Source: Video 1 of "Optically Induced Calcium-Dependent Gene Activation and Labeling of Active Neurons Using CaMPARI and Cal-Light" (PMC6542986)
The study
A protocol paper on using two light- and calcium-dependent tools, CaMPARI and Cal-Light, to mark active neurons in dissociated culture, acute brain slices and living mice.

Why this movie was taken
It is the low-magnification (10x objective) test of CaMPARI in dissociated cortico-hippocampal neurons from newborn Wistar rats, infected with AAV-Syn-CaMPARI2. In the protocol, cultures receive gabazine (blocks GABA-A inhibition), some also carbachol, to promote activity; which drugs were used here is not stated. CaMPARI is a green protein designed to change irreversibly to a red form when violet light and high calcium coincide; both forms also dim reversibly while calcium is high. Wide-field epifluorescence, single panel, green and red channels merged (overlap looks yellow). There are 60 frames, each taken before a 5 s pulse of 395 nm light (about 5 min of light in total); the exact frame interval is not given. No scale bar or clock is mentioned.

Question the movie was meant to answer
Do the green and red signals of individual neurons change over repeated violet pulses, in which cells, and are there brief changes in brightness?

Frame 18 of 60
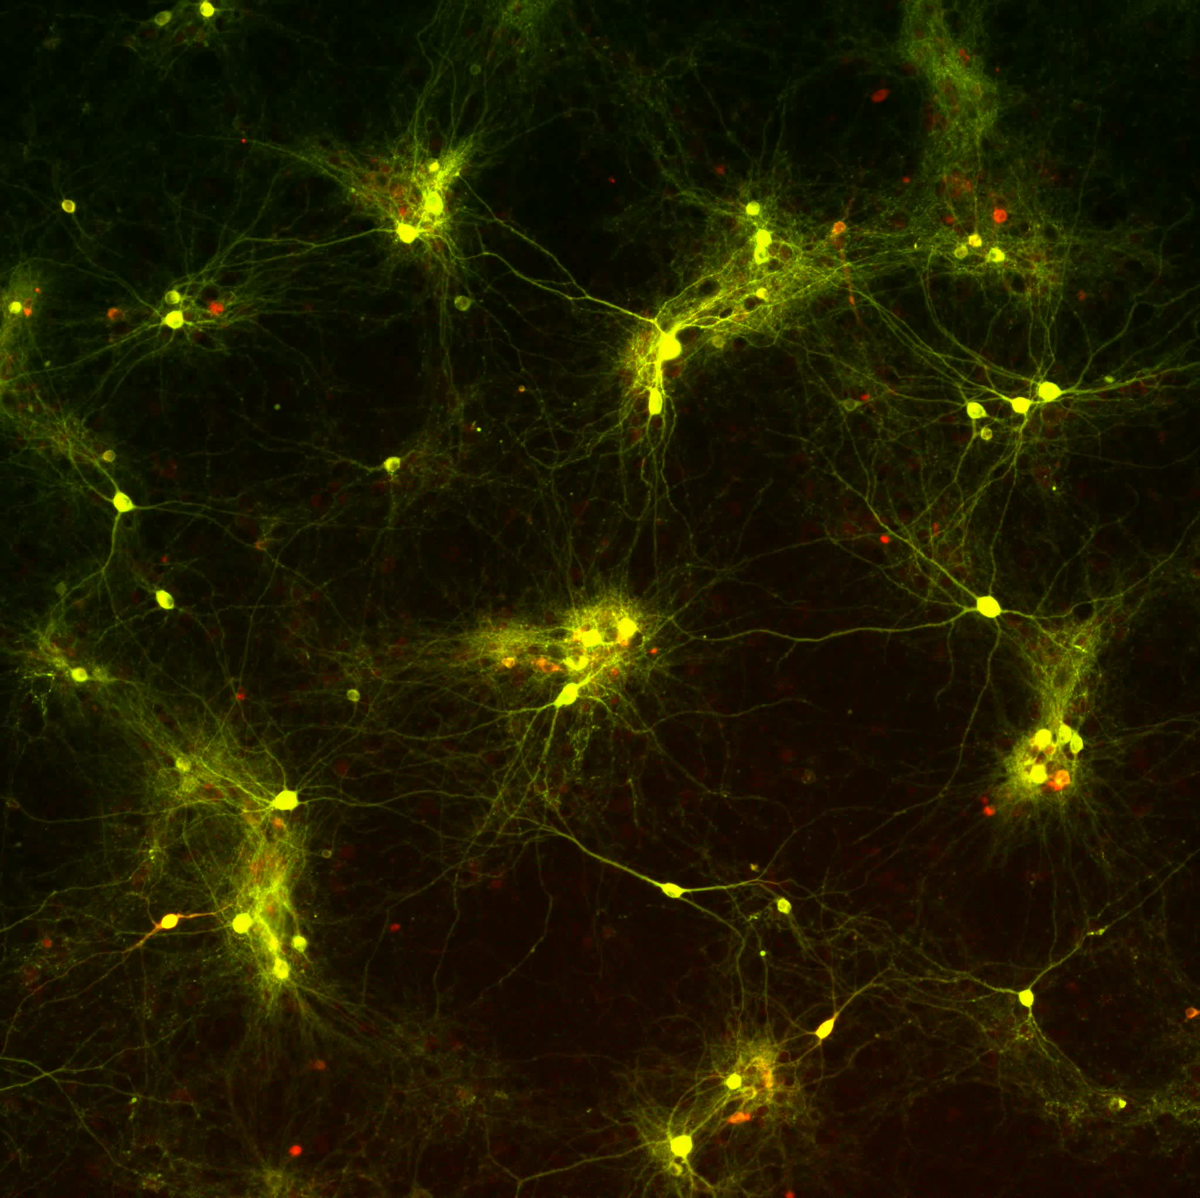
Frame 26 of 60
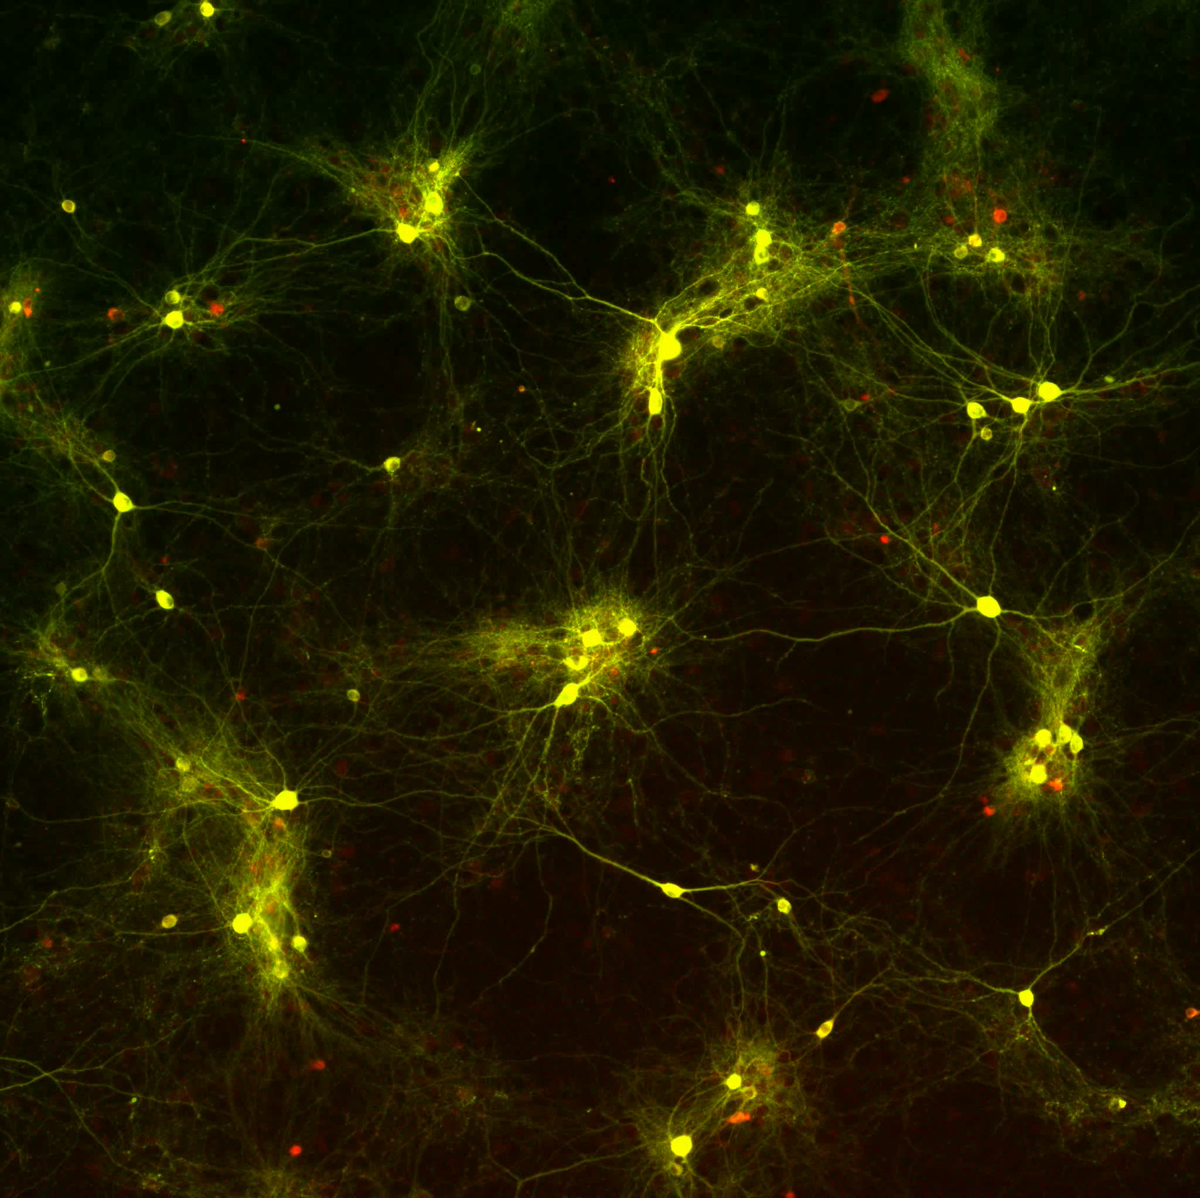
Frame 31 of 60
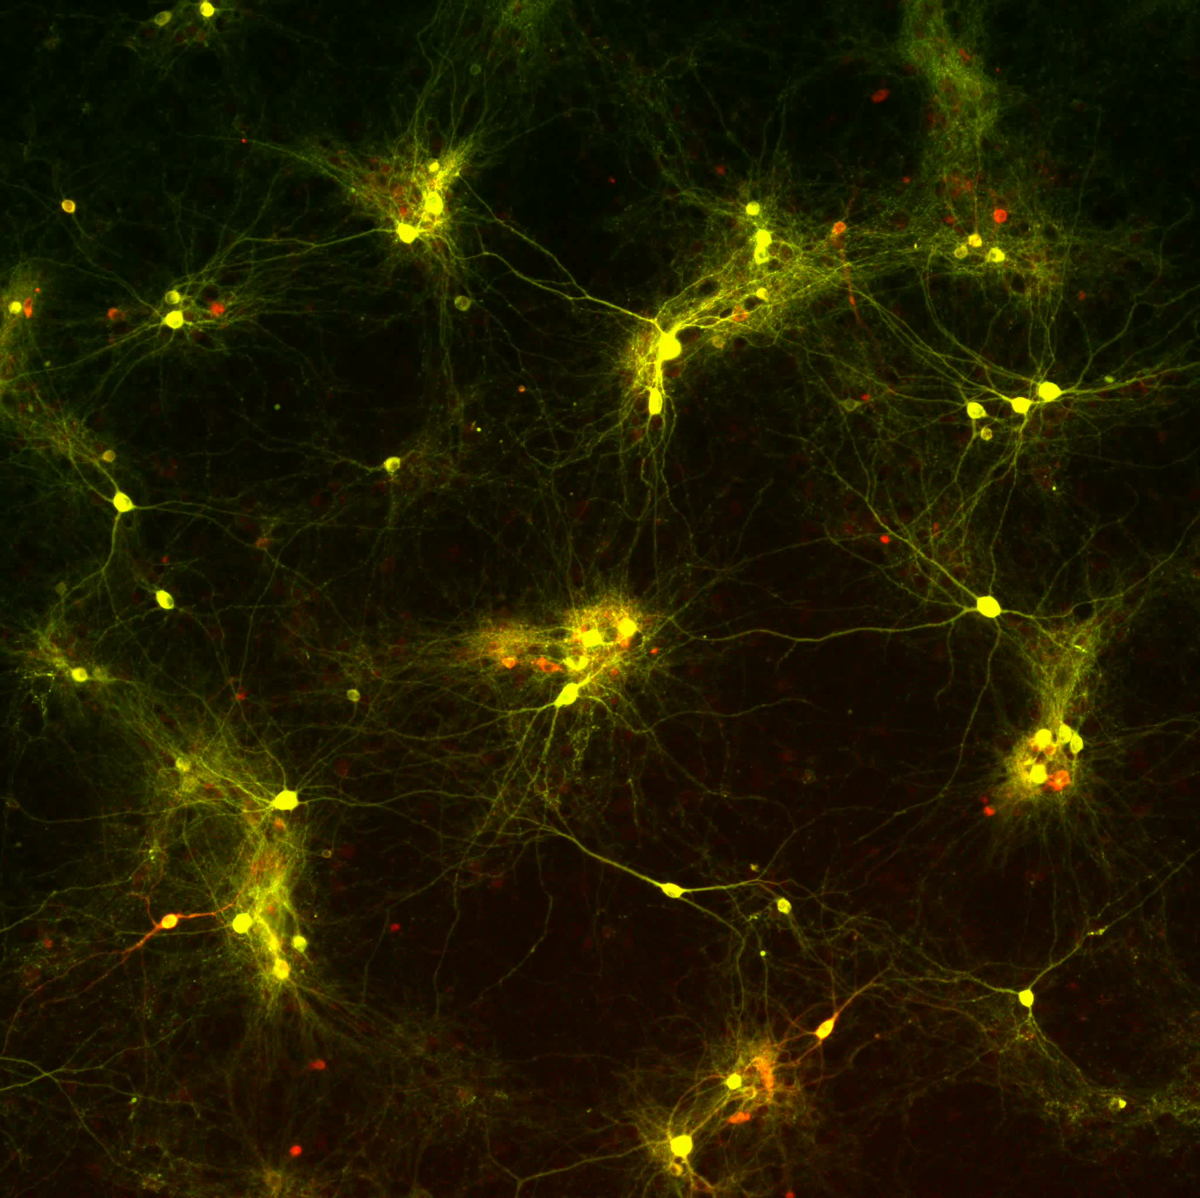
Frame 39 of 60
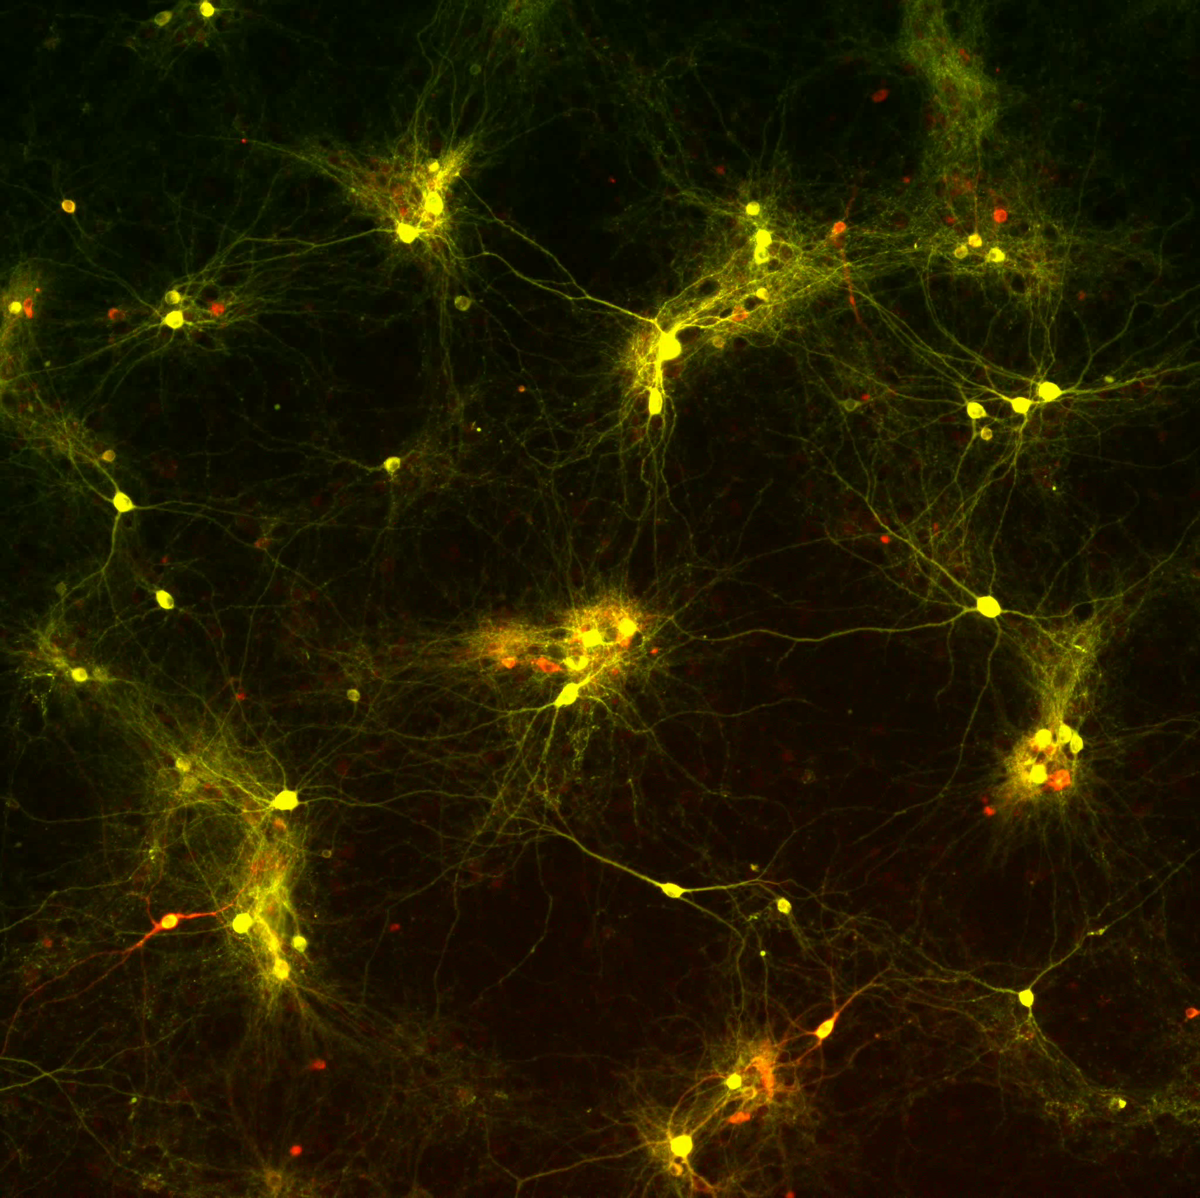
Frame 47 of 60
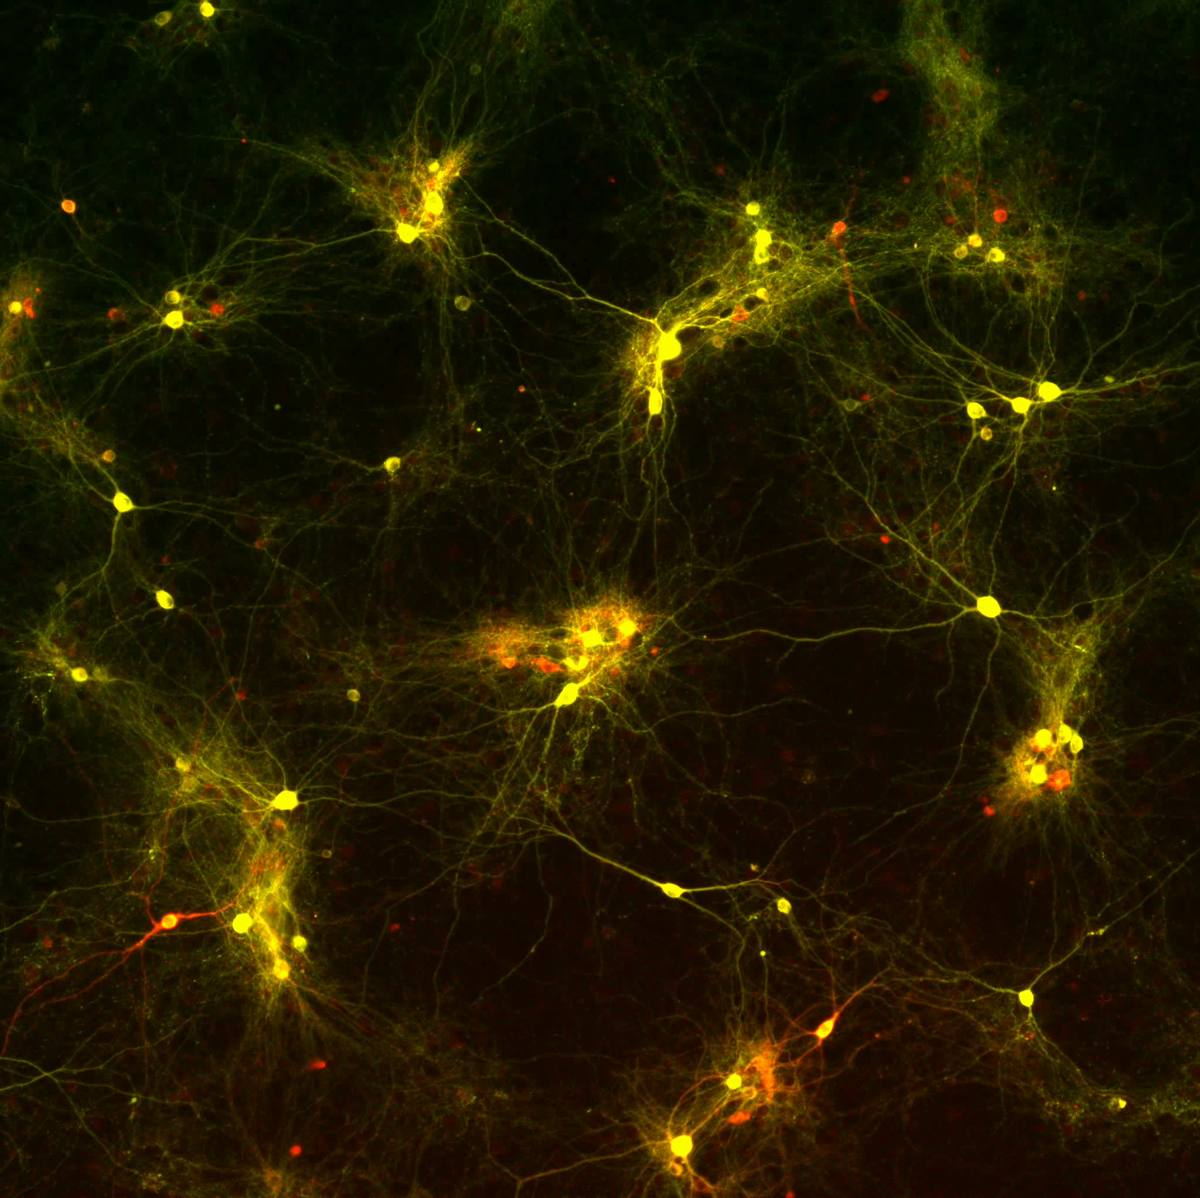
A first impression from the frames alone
A sparse set of neurons in distant clumps is co-active while bright immediate neighbours never visibly dim or convert. In the close-up the spindle-shaped cell and lowest-clump neuropil dim and convert repeatedly, while the bipolar neuron between the clumps, the large multipolar soma near the right-hand clump and their thin neurites stay sharp and only drift. Their thin neurites are unsaturated, so saturation alone does not hide a response there. Bursts in disinhibited cultures usually recruit nearly all neurons (known from other work). Intact inhibition, selective wiring or weak calcium entry in the others could explain this; the cause is inference.

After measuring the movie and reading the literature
Few neurons join shared bursts; neighbours stay unchanged
In a dish of rat neurons carrying a light-activated calcium marker, about ten separate cell sites spread over several clumps dim strongly in the same few snapshots, while 20 of 31 of the brightest neurons show almost no dimming and redden less.

What cannot be tested comes first: these movies have no synaptic block, TTX, drug comparison or electrical recording, so why some cells respond and others do not is open.

The contrast itself is real. In six frames (14, 26, 29, 36, 42, 57) part of the labelled network dims abruptly. By one measurement, 28 of 137 spots dip more than 3% at these frames and none at quiet frames. The spindle neuron's surround loses up to 33% of its green signal and the left red neuron's soma up to 47%; the bipolar neuron, right multipolar neuron and rightmost bottom neuron change by 0.6% or less. After merging neighbouring spots, ten separate responder sites remain. All ten dip in the first three events and 6-8 (green) or 8-9 (red) in the later three. Sites more than 300 px apart correlate at a median of 0.88, against 0.06 at most after time shifting.

Of 31 bright neurons with clipped somata, 20 show under 1% dimming in their unsaturated surround, 4 show 1-3% and 7 show 3% or more. The 20 are also flat in red. Only four lie within 100 px of a responder, so "immediate neighbours" fits a few and "between or beside" the rest. They are not wholly unconverted: red/green rises 1.25-1.57 fold, which reduced but present background conversion of CaMPARI2 could give, as could small calcium rises.

Video 2 repeats the split with a warning. Of 18 somata, 8 dip in both channels and 5 are flat in both, but 4 that look flat in green dip in red, and 1 is too noisy. One flat cell reddens 3.6 fold. Silence therefore means only "no dip this sensor can show".

I hold partial recruitment to shared bursts as most likely (0.55), with a sensor too insensitive for moderate calcium next (0.3). Graded responses speak for the second; flat red traces in the main movie's silent cells speak for the first. Brightness does not predict silence.

The reader expected nearly all neurons to join a disinhibited burst. In clustered cultures under bicuculline, bursts typically include only a subset of clusters (PMC4154651), and this culture is clumped. What is left as new is unequal recruitment of single cells within clumps, resting on few cells. The source paper says that active neurons dim and convert and shows red and yellow neurons together in Figure 4A, from this same field, without plotting dimming or synchrony. It is a sound, modest case of a known kind.

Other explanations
(1) Sensor too insensitive to moderate calcium, about 0.3: all or most cells fire, but only the strongest show it. For: graded responses, 4 red-only cells in Video 2, 1.25-1.57 fold reddening of silent cells, CaMPARI2 less sensitive than CaMPARI1 in vivo (PMC9871923). Against: the 20 silent cells are flat in red too in the main movie. The reddening also fits calcium-independent background conversion.
(2) High expression buffers or disables the sensor, about 0.08. For: 20 of 31 saturated somata silent. Against: brightness does not predict dipping (rho -0.09 and 0.14; 0.11 in unsaturated spots), and 73 of 106 dimmer spots are silent.
(3) Saturation or lossy coding hiding small dips, about 0.03 as a full cause: real for somata, and several flat Video 2 traces have zero noise, which coding or smoothing may produce. Against: unsaturated perisomatic pixels are flat where others dip over 8%, and Fig. 4A shows unsaturated unequal conversion.
(4) Unhealthy or photostressed responders, about 0.03: the left red cell's dips deepen and lengthen; processes look intact and brightness recovers. Health was not tested.
(5) Lamp or focus, under 0.01: 0 of 137 at quiet frames, and silent cells in the same frames.
Intact inhibition, cell type or selective wiring are possible causes inside the leading reading; untested.

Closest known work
Nearest: PMC4154651 (opened, passages). Same: in clustered cultures with inhibition blocked, bursts typically include a subset of clusters while others stay silent; homogeneous cultures light up entirely. Differs: whole clusters are scored, with no violet light. Left as new: unequal recruitment of individual cells, including 4 silent bright cells within 100 px of a responder.
PMC6542986 (source, opened): Fig. 4A shows unequal conversion of neighbours.
PMC6202339 (opened, passages): CaMPARI2 marks high- against low-calcium cells; background conversion reduced, not absent.
PMC9871923 (opened, passages): only some neurons show significant CaMPARI dimming in vivo; fewer with CaMPARI2.
PMC3426566 (opened, passages): cultures with bicuculline; regions were placed on active neurons only.
PMC3866384, PMC8326976 (not opened; openings): activity and inhibition in culture.

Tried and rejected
Rejected: drift, lamp or focus; saturation as sole cause; brightness predicting silence. Withdrawn after retesting: "17 responders" (10 sites after merging), a "fixed" ensemble, and (942,1091) in Video 2 as silent (red dips, mean 2.8%). Outside the six events, sites add mainly adjacent recovery frames; the left red cell also dips at 53-54. One map script failed on formatting and was replaced. Searches for cell-level silence in disinhibited culture found nothing closer.

